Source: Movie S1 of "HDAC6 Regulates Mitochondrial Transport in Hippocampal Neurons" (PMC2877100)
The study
The authors culture hippocampal neurons (the paper names rat for its cultures), label mitochondria with a red fluorescent protein, film them in axons by time-lapse fluorescence microscopy, and test whether the activity of HDAC6, a cytoplasmic enzyme that deacetylates tubulin, affects mitochondrial trafficking.

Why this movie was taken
It is the one-hour recording made before adding tubacin (20 µM), a specific HDAC6 inhibitor; two further one-hour movies follow after the drug. No drug is present here. Red is MitoTurboRFP, delivered by lentivirus, which marks mitochondria; nothing else is labelled, so the axons themselves are not visible. Single panel, widefield fluorescence, 63× oil objective, cultures held at 37 °C. One frame every 10 s, 360 frames; the printed clock (h:min:s) runs from 00:00:00 to 00:59:49. No scale bar is visible in the frames provided and no pixel size is given.

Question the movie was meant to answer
In untreated neurons, how many mitochondria move along the axon during one hour, and how fast, as a baseline for comparison with the same segment after the drug?

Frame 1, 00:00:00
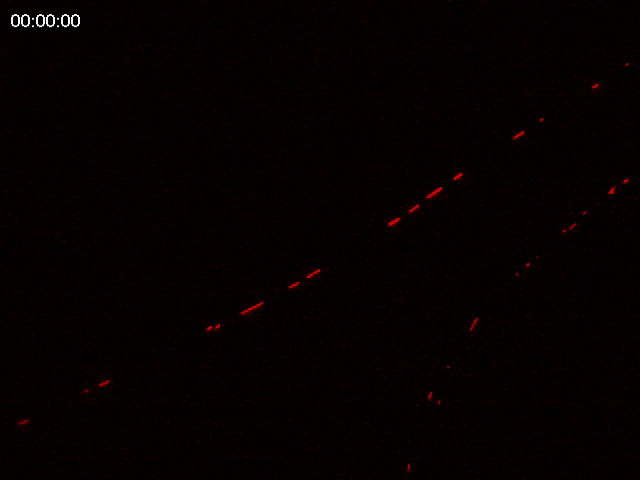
Mitochondria are spaced along what are probably two separate axons, or two stretches of one, in hippocampal neurons. The axons are unlabelled, but MitoTurboRFP in the mitochondria traces their course: one nearly straight row of mostly rod-shaped organelles, and a second, curving row of generally shorter, dimmer ones. Each row is broken into single organelles with long empty gaps, as expected for a process so thin that mitochondria line up lengthwise within it. The longest rods may be single mitochondria or several end to end.

From other work, axonal mitochondria supply ATP and buffer calcium locally. Kinesin-1, coupled through Miro and TRAK adaptors, carries them along microtubules toward the axon tip, and dynein carries them back toward the cell body. Many stay docked for long periods, partly through the anchor syntaphilin. HDAC6 removes acetyl groups from α-tubulin, and acetylated microtubules have been reported to favour kinesin-1 binding, so inhibiting HDAC6 might alter this traffic. This drug-free hour sets the baseline.

A single frame cannot separate docked from moving mitochondria, and neither cell body nor growth cone is visible, so anterograde and retrograde cannot yet be assigned. The small dots could be short mitochondria in transit, but that is a guess for later frames to test.

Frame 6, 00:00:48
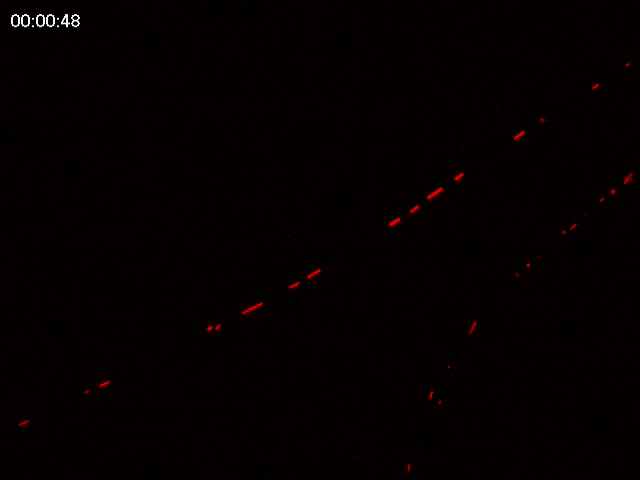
The axon with the curving row now shows the first sign of transport. Near the end of that row that runs out of view, a short mitochondrion probably advances about the length of a longer rod, mostly in the first 20 s, and then pauses. Just ahead, a brighter mitochondrion appears to resolve into two: one stays, while the other slips forward until it touches the next organelle. Both moves go the same way, so one motor type could drive both, but kinesin and dynein cannot be told apart without knowing the axon's polarity. The separation may be fission or two overlapping mitochondria parting; the contact is not evidence of fusion. With 10 s gaps, dimming of one dot and brightening of another could also mimic the first run.

The straight row holds its spacing, as expected of docked mitochondria. Most small dots also stay put, so small size alone does not mark mitochondria in transit.

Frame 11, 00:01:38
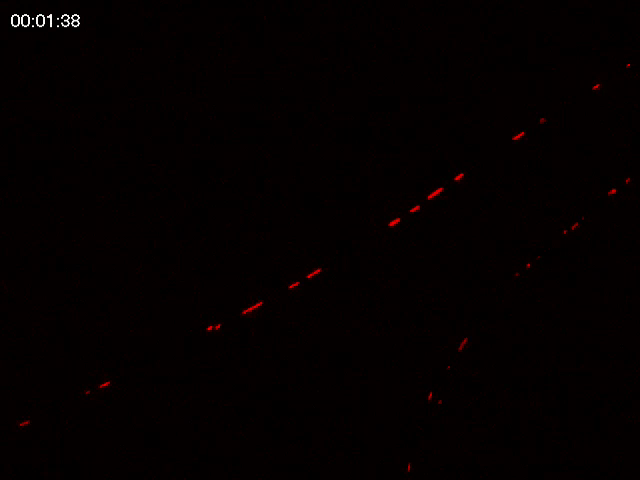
The curving axon now carries mitochondria in both directions. A rod near the bend holds almost still for about 30 s, then travels slightly more than its own length away from the earlier movers over the last 20 s, in two similar steps without obvious stretching. At the other end, one of the two touching mitochondria leaves view by 01:18 while its partner stays, so their contact was not lasting fusion. Behind them, a small mitochondrion, probably the one that had paused, creeps forward until it can no longer be resolved from its stationary neighbour; overlap or docking would look the same as fusion.

If this row is one axon, whose microtubules normally share one orientation, kinesin-1 probably drives one direction and dynein the other, though which is which remains unknown. The rod's abrupt start suggests release from an anchor or a motor switching on. The straight row remains docked, so transport still involves only a minority.

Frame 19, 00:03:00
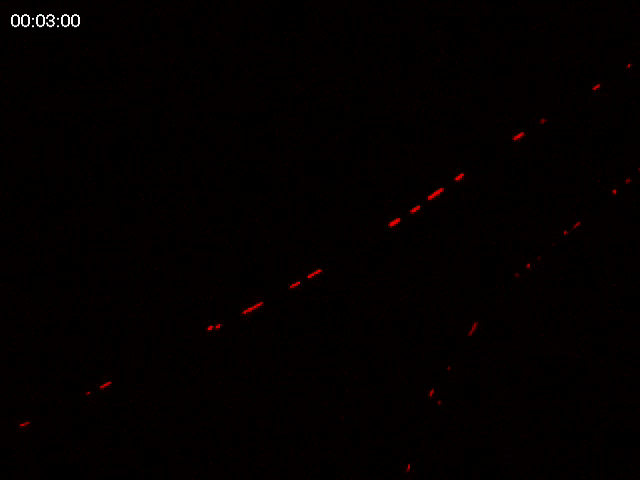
Single mitochondria in the curving axon now reverse direction, so two directions of traffic need not mean two sets of organelles. The rod near the bend pauses, travels back about its own length by 02:18, slips about half that distance toward its 01:38 position by 02:48, then advances again by 03:00. Kinesin-1 and dynein probably both ride on this mitochondrion, their balance flipping within seconds, though elastic recoil could contribute to the slip.

Near the end that leaves view, a small mitochondrion, probably the one that had crept up to its neighbour, separates by 01:48 and passes the next stationary organelle by 02:08. It seems to return and overlap that organelle at 02:30, then moves outward again, so the earlier merging was overlap or docking rather than lasting fusion. A very faint dot probably runs the opposite way past two stationary mitochondria between 02:08 and 02:30, then stops. Docked mitochondria evidently do not block the track. The straight row remains docked.

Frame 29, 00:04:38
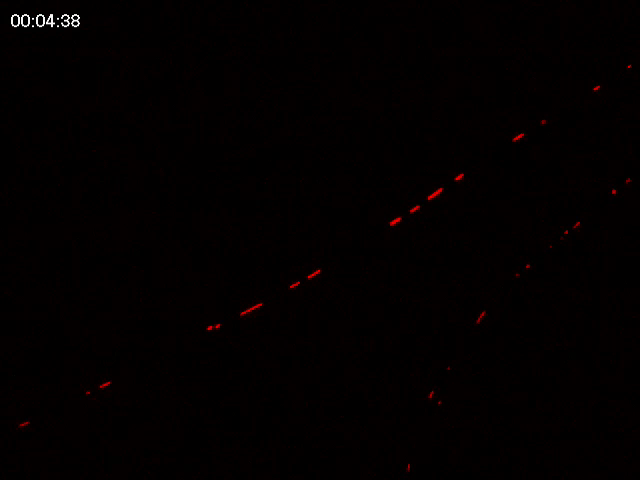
The rod near the bend is still being pulled both ways along the curving axon, but one direction is gaining. It jumps about half its length by 03:30 toward the end where the axon leaves view, falls back by 03:48, then advances in steps from 04:08 to 04:38, ending nearly one rod length ahead of its 03:00 position. Opposing motors, or a motor pulling against an elastic tether, could explain the false start. The later steps suggest that one side has taken over. Much of the slow net speed comes from reversals, so an average says little about how fast the motors themselves run.

A faint mitochondrion also leaves its docked neighbour by 03:48 and apparently joins another faint one. They separate by 04:18, and one ends near the next docked organelle. Which of the two moved on is unclear, so this is probably transient overlap, not fusion. The mitochondrion at the axon's outgoing edge has left view by 04:38. The straight row remains docked.

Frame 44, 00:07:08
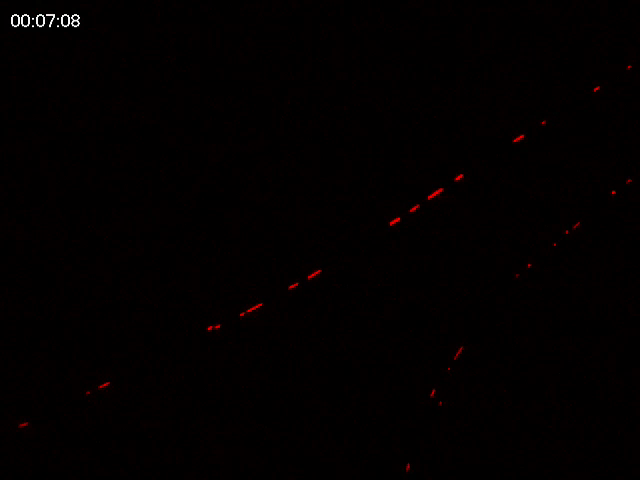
The rod in the curving axon keeps reversing and then makes its longest run so far. Until 06:18 it shuttles back and forth over about one of its own lengths, with at least four more reversals, and is back near its 04:38 position at 06:18. It then goes about three rod lengths toward the bend by 07:08. The direction that seemed to be winning at 04:38 therefore did not hold. Loss of a tether or a lasting switch in the dominant motor could both explain the sustained run, though it may yet reverse too. The rod now nears a tiny mitochondrion that stays put, so the two organelles are under separate control.

In the straight row, the longest rod develops a gap near one end from about 06:18, clear by 07:08, while its outer tips stay nearly in place. This is probably fission, or two end-to-end mitochondria becoming resolvable; a constriction thinning the matrix marker could look the same. The rest of the row remains docked. On the curving axon, two faint dots give way to one, probably through overlap or one moving away.

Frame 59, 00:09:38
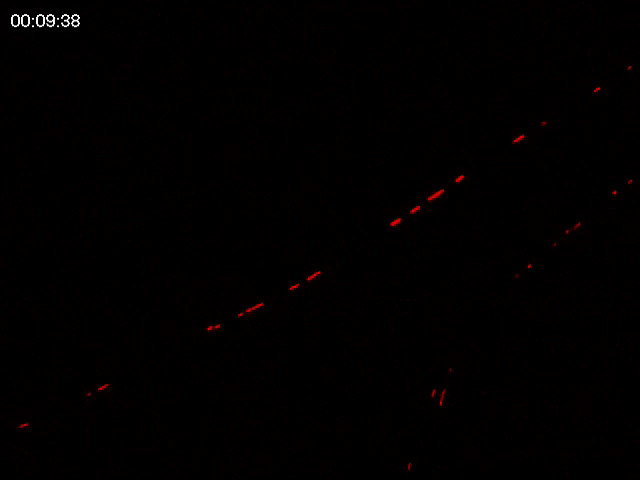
The rod in the curving axon keeps going in the direction it chose after 06:18, with only two short lapses. It slips back about half its length by 07:38, then advances more than a rod length by 08:00. By 08:18 it lies over the spot of the stationary tiny mitochondrion, steps past it by 08:30, falls back over it by 08:50 and then moves on for good. The tiny dot shows in its old place whenever the rod is clear of it, so the rod passed its neighbour without fusing with it or dragging it along.

Having moved roughly six rod lengths since 06:18, the rod is unlikely to be held by one elastic tether. One motor team now probably dominates, with brief lapses. By 09:38 the rod overlaps another small mitochondrion, so its extra apparent length need not be fusion. It also lies beside a docked organelle, suggesting parallel processes or a branch here.

A very faint, small mitochondrion probably runs the opposite way, entering before the bend about 07:20, passing the rod near 08:10 and covering some fourteen rod lengths in 90 s. Much faster traffic therefore shares this axon with the hesitant rod.

The straight row remains docked, and the gap in its longest rod persists, favouring separation over a passing constriction.

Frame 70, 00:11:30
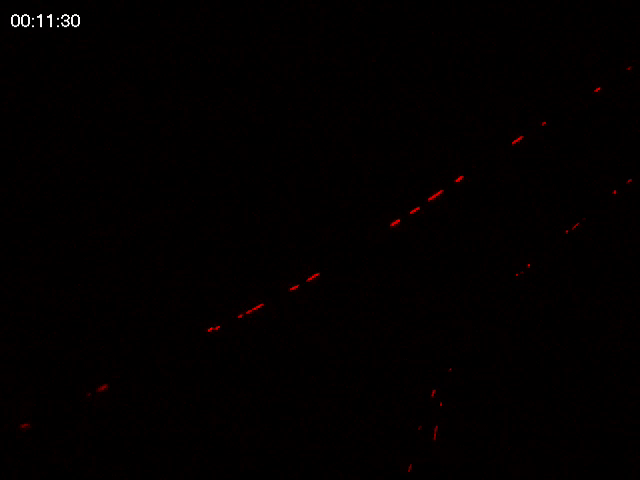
The rod in the curving row escapes another stop and runs on in the direction it has held since 06:18. It hovers over a small mitochondrion until 10:18, covers about one and a half of its own lengths by 10:38, then slows and slips back slightly by 11:30. The small mitochondrion stays behind, supporting overlap rather than fusion. Repeated stops beside docked organelles might reflect local anchoring or crowding, but motor switching fits equally well.

Meanwhile a faint, small mitochondrion emerges beside the lowest docked one by 10:00 and advances steadily the opposite way. The two movers draw level in separate, nearly parallel lanes, so they probably occupy neighbouring branches or processes. Their opposite directions therefore need not mean opposite motors, which weakens my earlier one-axon inference. The rod's own reversals still favour both motors acting on it.

Past the bend, one faint dot disappears by 10:38 and another appears between two docked mitochondria by 11:30, perhaps the same organelle. The straight row remains docked.

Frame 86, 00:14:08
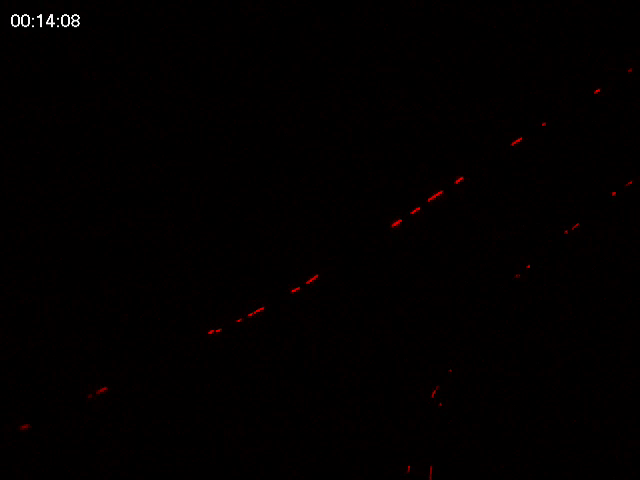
The rod in the curving row keeps switching between fast runs and reversals, probably as its opposing motors trade control. It runs about two of its lengths onward by 12:00, slips back roughly half a length by 12:18, then leaves view by 12:48. A rod of similar length edges back into the same lane by 13:38 and is mostly visible by 14:08. It is probably the same one returning, which would end the direction held since 06:18, but a newcomer cannot be excluded.

The faint mitochondrion travelling the opposite way moves slowly to a docked rod, reaches it by about 13:18 and overlaps it. By 14:08 a faint extension projects from that rod's far end, suggesting the mover is passing rather than fusing.

Past the bend, another faint dot lingers until 12:18, then moves toward the axon's outgoing edge and becomes indistinguishable from a docked neighbour by 13:38.

In the straight row, the piece that parted from the longest rod slips farther from it between about 13:10 and 14:08, widening the gap. Independent movement of the piece shows that the two are now separate organelles, not one rod with a thin waist. The other mitochondria there remain docked, so this baseline traffic still involves only a few organelles.

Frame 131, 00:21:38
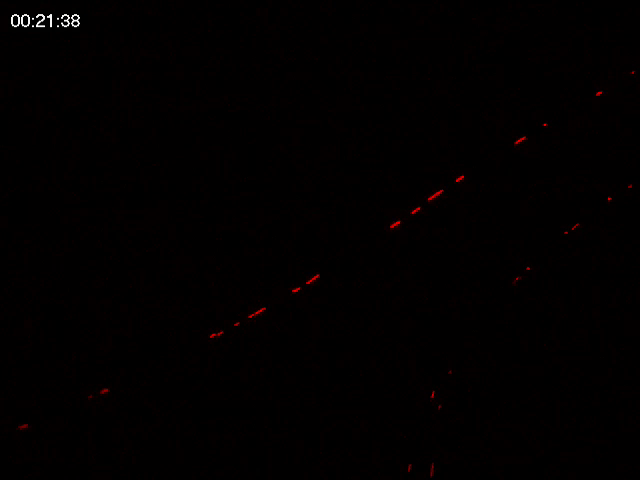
The faint mitochondrion in the curving row completes a long run in one direction, with stops but no clear reversal, which fits one motor team that repeatedly disengages and re-engages. It has left the docked rod by 15:18 and lingers beside the next small docked mitochondrion until about 17:30, crosses to its other side by 17:50 and is clear of it by 18:00. After another rest until 18:50 it covers about three lengths of the straight row's central-cluster rod by 20:00, then pauses again. By 21:38 it has reached the faint docked mitochondrion beyond the bend, which now looks elongated and carries about twice its former signal, as expected if the two lie together. The docked rod remains behind without its extension, supporting passage over fusion there.

The mover's lane therefore continues into the row beyond the bend, where the larger moving rod was first seen, so the lanes probably meet there as a branch or as bundled axons.

That larger rod, if it is the one that returned, only wavers at its exit. Near the axon's outgoing edge, a previously docked dot shifts about its own length toward the bend after 20:18, so docking need not be permanent. The straight row stays essentially docked.

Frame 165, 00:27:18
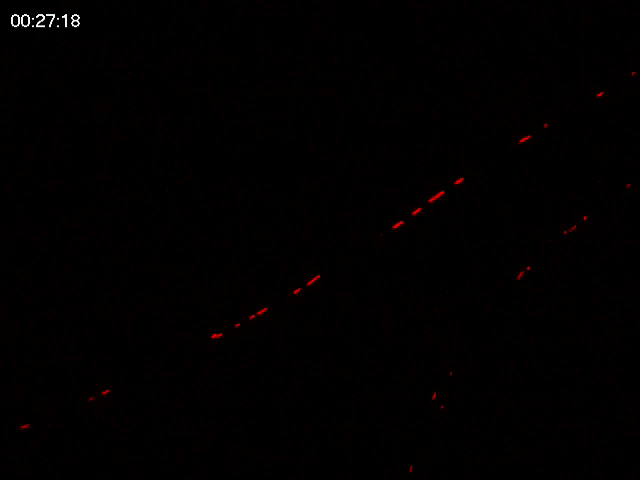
Faint, small mitochondria now run long stretches of both axons, so transport is brisk even where the bright mitochondria stay docked. In the straight axon, one comes past the first docked rod by 25:30, lies in a gap between docked rods at 26:18 and is past the central cluster by 27:18, about eight lengths of that cluster's longest rod per minute. A second, fainter one probably follows some tens of seconds behind in the same direction. The earlier notes' "docked" therefore describes this axon's bright mitochondria, not the whole axon. One bright rod creeps about a third of its length toward its neighbour between 26:00 and 26:40, just as the first mover passes it the other way. Contact might have loosened it, but coincidence is possible.

In the curving row, a faint mitochondrion appears before the bend by 24:40, passes the docked group there by 26:00 and reaches the docked pair at the bend by 27:18. It covers four to five such lengths per minute without a resolved reversal, suggesting one engaged motor team. Beyond the bend, the undocked dot steps again at 22:00, runs farther inward between 24:10 and 24:30, then halts beside a docked rod. The larger rod advances inward by 22:38, drifts back and leaves by about 26:30, again switching direction.

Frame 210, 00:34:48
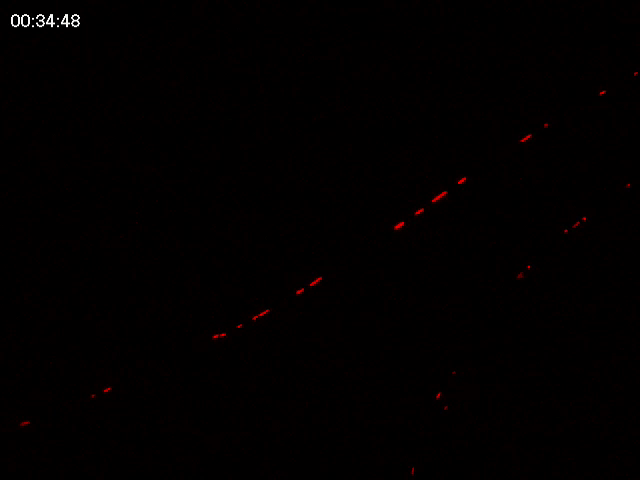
Small, faint mitochondria now carry nearly all the traffic and run both ways along each axon, while the bright ones stay docked. Size and transport therefore seem linked in this segment after all, which revises my early view that small size says little, although many small ones are docked too.

In the curving axon, the mover that had reached the bend runs straight on and leaves at the outgoing edge by about 29:30. From 30:50 another travels the opposite way, from that edge around the bend and past the docked group by 33:40, at seven to eight lengths of the central cluster's longest rod per minute. In the straight axon, the leading runner's direction is still followed beyond the longest rod at 28:30. Between about 30:00 and 32:18 a different mitochondrion probably crosses nearly the whole visible stretch the other way, at about fourteen such lengths per minute. Opposite motors probably drive the two directions within each axon, but without polarity they cannot be named.

The earlier visitor has not left the faint docked organelle beyond the bend, whose signal stays about double its level before that arrival. A mover can thus be captured; abutting and fusion would look alike.

In the straight row, two small docked mitochondria near the longest rod, distinct at the start but blurred together since about 20:00, are resolved again by 34:48. That points to parting of neighbours rather than fission.

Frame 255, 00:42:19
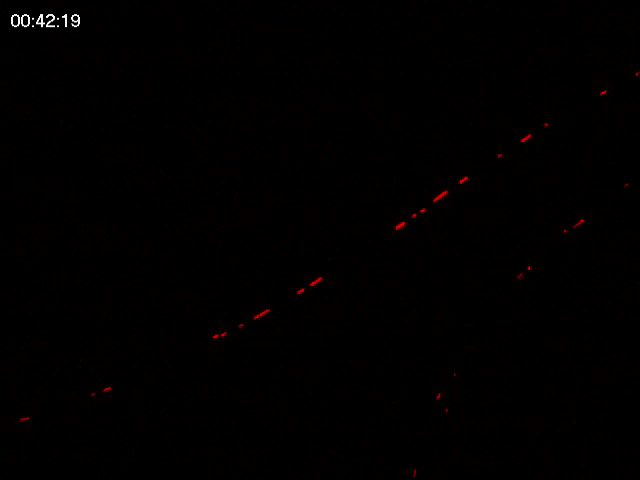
Two mitochondria make long runs, while docked ones change their boundaries more than their positions. In the curving axon, a mitochondrion is before the bend at 38:30, overlaps and briefly lengthens a docked rod at 38:38, and leaves at the outgoing edge by about 40:20. At nearly eleven lengths of the central cluster's longest rod per minute without a reversal, it suggests firmly engaged motors of one kind. In the straight axon, another enters by 39:20 and slides onto the first docked rod by about 40:08, raising its signal by half. It waits there for over a minute, emerges on the inner side by 41:30 and lies between docked rods at 42:19, heading for the central cluster. The rod's signal falls back to its former level, so the two overlapped without fusing.

One rod in the central cluster parts by about 35:10 into two shorter pieces, with a gap that persists through 42:19. This is probably fission, although abutting mitochondria parting would look similar. Farther along, a second, shallower gap within the remainder of the longest rod is no longer resolved by 42:19, so a constriction may have relaxed or two parts may have touched. The piece that separated after 06:18 is a different one and still lies apart. Beyond the bend in the curving axon, the dot that undocked earlier closes onto its docked neighbour by 42:19; contact alone does not show fusion.

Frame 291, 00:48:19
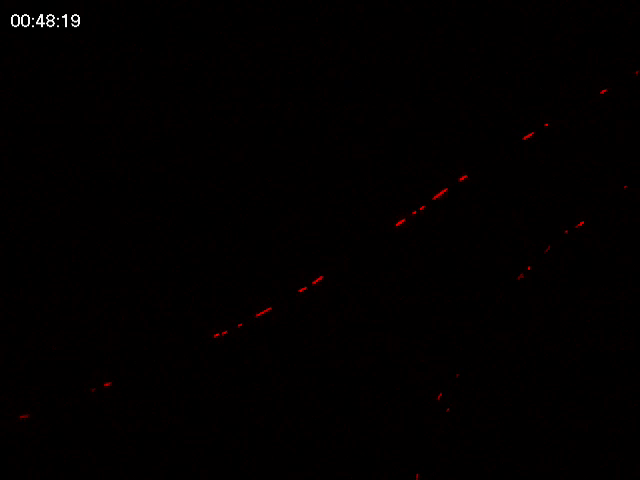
Long, directed runs now stand out in both axons, probably powered by one motor team that stays engaged for minutes. In the straight axon, the faint mitochondrion seen between docked rods at 42:19 has probably crossed the entire central cluster by 43:19, nearly nine lengths of that cluster's longest rod. A similar dot lies much farther on in the same direction at 45:19. This supports the suggested direction, although the organelle is not resolved at 44:19, perhaps because it overlaps a docked rod.

In the curving axon, one faint mitochondrion probably travels inward past the bend between 43:19 and 45:19 at about six such lengths per minute, with no reversal resolved. A second follows more fitfully: it hardly moves from 45:19 to 46:19, overlaps a docked dot by 47:19 and clears it by 48:19. Pauses could reflect motor switching or local obstacles.

The bright mitochondria remain docked. Without axon polarity, kinesin and dynein still cannot be assigned.

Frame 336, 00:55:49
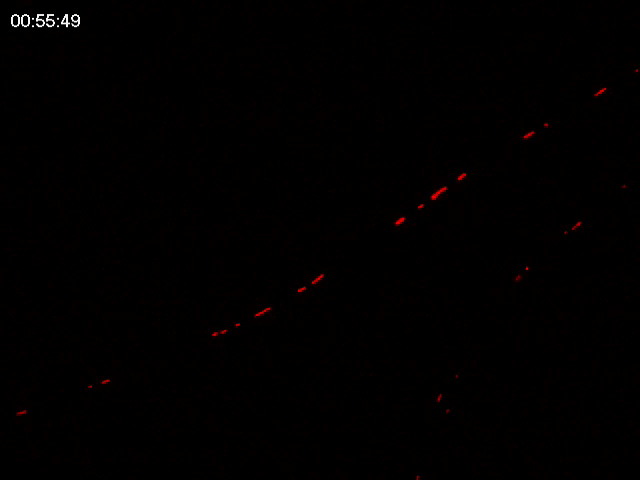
Two mitochondria travelling in opposite directions meet in the curving axon. The fitful inward one reaches the docked pair at the bend by 49:39, then covers more than six lengths of the central cluster's longest rod in about 40 s before slowing among the docked group beyond. Another enters from that end by 50:30. The two come together at 50:49, stay overlapped until 51:19 and are apart by 51:29. They probably passed each other, although touching and both reversing would look the same. One leaves inward by about 52:20; the other runs around the bend and out at the other edge by 53:00, at about ten such lengths per minute. The brief stall could reflect crowding as well as motor switching. No clear mover remains there by 53:19.

In the straight axon, the two pieces of the central-cluster rod come back together by 52:20. By 54:39 one has moved onto the adjacent long rod. The small spot loses about half its signal and the long rod gains a similar amount, so a mitochondrion changed places, though overlap and fusion cannot be separated. At this axon's edge, a mitochondrion enters around 54:00, reaches the first docked rod by 55:10 and has slid over it by 55:49, leaving the rod longer on its inner side with about twice its former signal. The other bright mitochondria remain docked.

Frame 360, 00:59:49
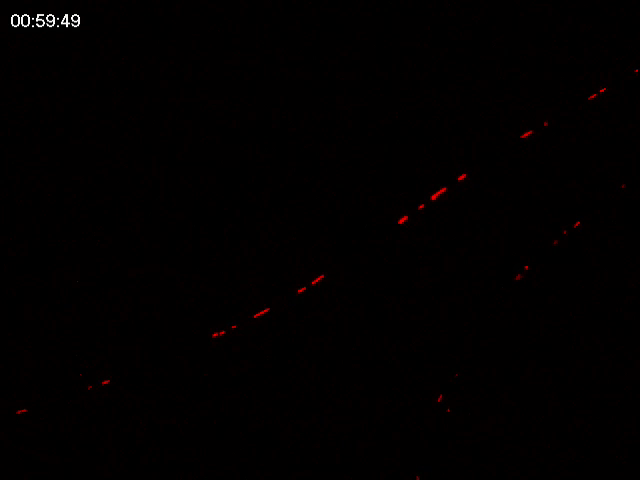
The baseline hour ends with most mitochondria still docked and a few changing their state under motor control. In the curving axon, the docked pair beyond the bend, the rod and the dot that had joined it, stretches on its inner side at 59:09. Then it loses about a third of its signal as a small mitochondrion appears past the neighbouring dot by 59:49. No arrival from the outgoing edge was seen in the preceding minutes, so this is probably an undocking or a fission fragment pulled away by a motor, rather than a mover passing through.

In the straight axon, the first docked rod stays extended for minutes, then resolves into two by 59:30, the inner piece slightly farther in. Because the combined signal had doubled when the newcomer arrived, this is most simply the newcomer slipping off the inner side after a rest of about four minutes, although fusion followed by fission cannot be excluded. Farther along, two small docked mitochondria merge visually by 58:31 but are distinct again at 59:49, arguing against lasting fusion. The piece shed by the longest rod creeps nearer to that pair. Between 57:20 and 58:20 a faint mitochondrion probably races through this axon, crossing about 29 lengths of the central cluster's longest rod in one minute, the fastest run of the hour.

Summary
Mitochondria in these hippocampal axons form a mostly docked population threaded by a small moving one. Bright rods in the straight axon hold nearly the same spacing at 00:00:00, 34:48 and 59:49, which would keep ATP supply and calcium buffering local. In the curving row, the large rod reversed repeatedly until 06:18, ran for minutes, left view by 12:48, probably returned by 13:38 and left again by about 26:30. Opposing motors, presumably kinesin-1 and dynein, are the likely cause. Other traffic was mainly small and faint, with long directed runs both ways in both axons. Most movers passed docked neighbours without fusing: a rod overlapped from 40:08 to 41:30 regained its former signal. Others were captured. One arrived beyond the bend at 21:38, and the doubled signal there lasted to the end.

Docked organelles changed too. A piece separated from the straight row's longest rod after 06:18 and moved away in small steps. A second, shallower gap within the remaining rod closed by 42:19. A central-cluster rod parted by 35:10, its pieces rejoined at 52:20, and one moved onto the adjacent long rod by 54:39. The axons are unlabelled, so polarity and the number of branches remain unknown.

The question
The movie answers this partly. Of about 30 mitochondria resolved at 00:00:00, most stay put. Following every 10 s frame, I find about twenty moving organelles over the hour, including arrivals from outside; a few may be the same one returning, and the faintest could be missed. Long runs through the curving axon include four toward its outgoing edge (from about 07:20, 24:40, 38:30 and 50:30) and three the other way (from about 30:50, 43:19 and 45:00). In the straight axon four run one way (two near 26:00, then from 41:30 and 57:20) and one the other (30:00).

Without a scale, speeds are relative. Most long runs cover four to eleven lengths of the central cluster's longest rod per minute, one about fourteen, and the last probably about 29. The large rod, pausing and reversing, averages between one and two over its sustained run. A pixel size would turn these into a usable baseline. This movie cannot show a drug effect.

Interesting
1. The piece shed by the longest docked rod is beside it at 07:08, but lies closer to the neighbouring small pair by 59:49. Fission may release small, movable mitochondria from docked ones. Movement is fairly certain; fission is not, because abutting organelles could part. Photoactivating half of a rod's matrix marker, with an outer-membrane label and Drp1 inhibition, would test this.

2. Small, faint mitochondria dominate traffic, yet the large rod also travels. Size might affect anchoring or drag, but in cortical axons mitochondria elongated by loss of the fission factor MFF could still make sustained runs (PMC6258764). My confidence is moderate, since faint organelles may simply hold less marker or lie out of focus. Volume measurements and tracking with and without syntaphilin would help.

3. Docking can end and begin again: a bright mitochondrion near the curving axon's outgoing edge, in place until about 20:00, ran inward in steps until 24:30, stopped beside a docked rod and closed onto it by 42:19. At 59:20 a piece of this pair moved on. Local calcium or anchor loss might trigger release. The moves are clear; their cause is a guess. Imaging calcium with syntaphilin, plus an axon-polarity marker, would test it.

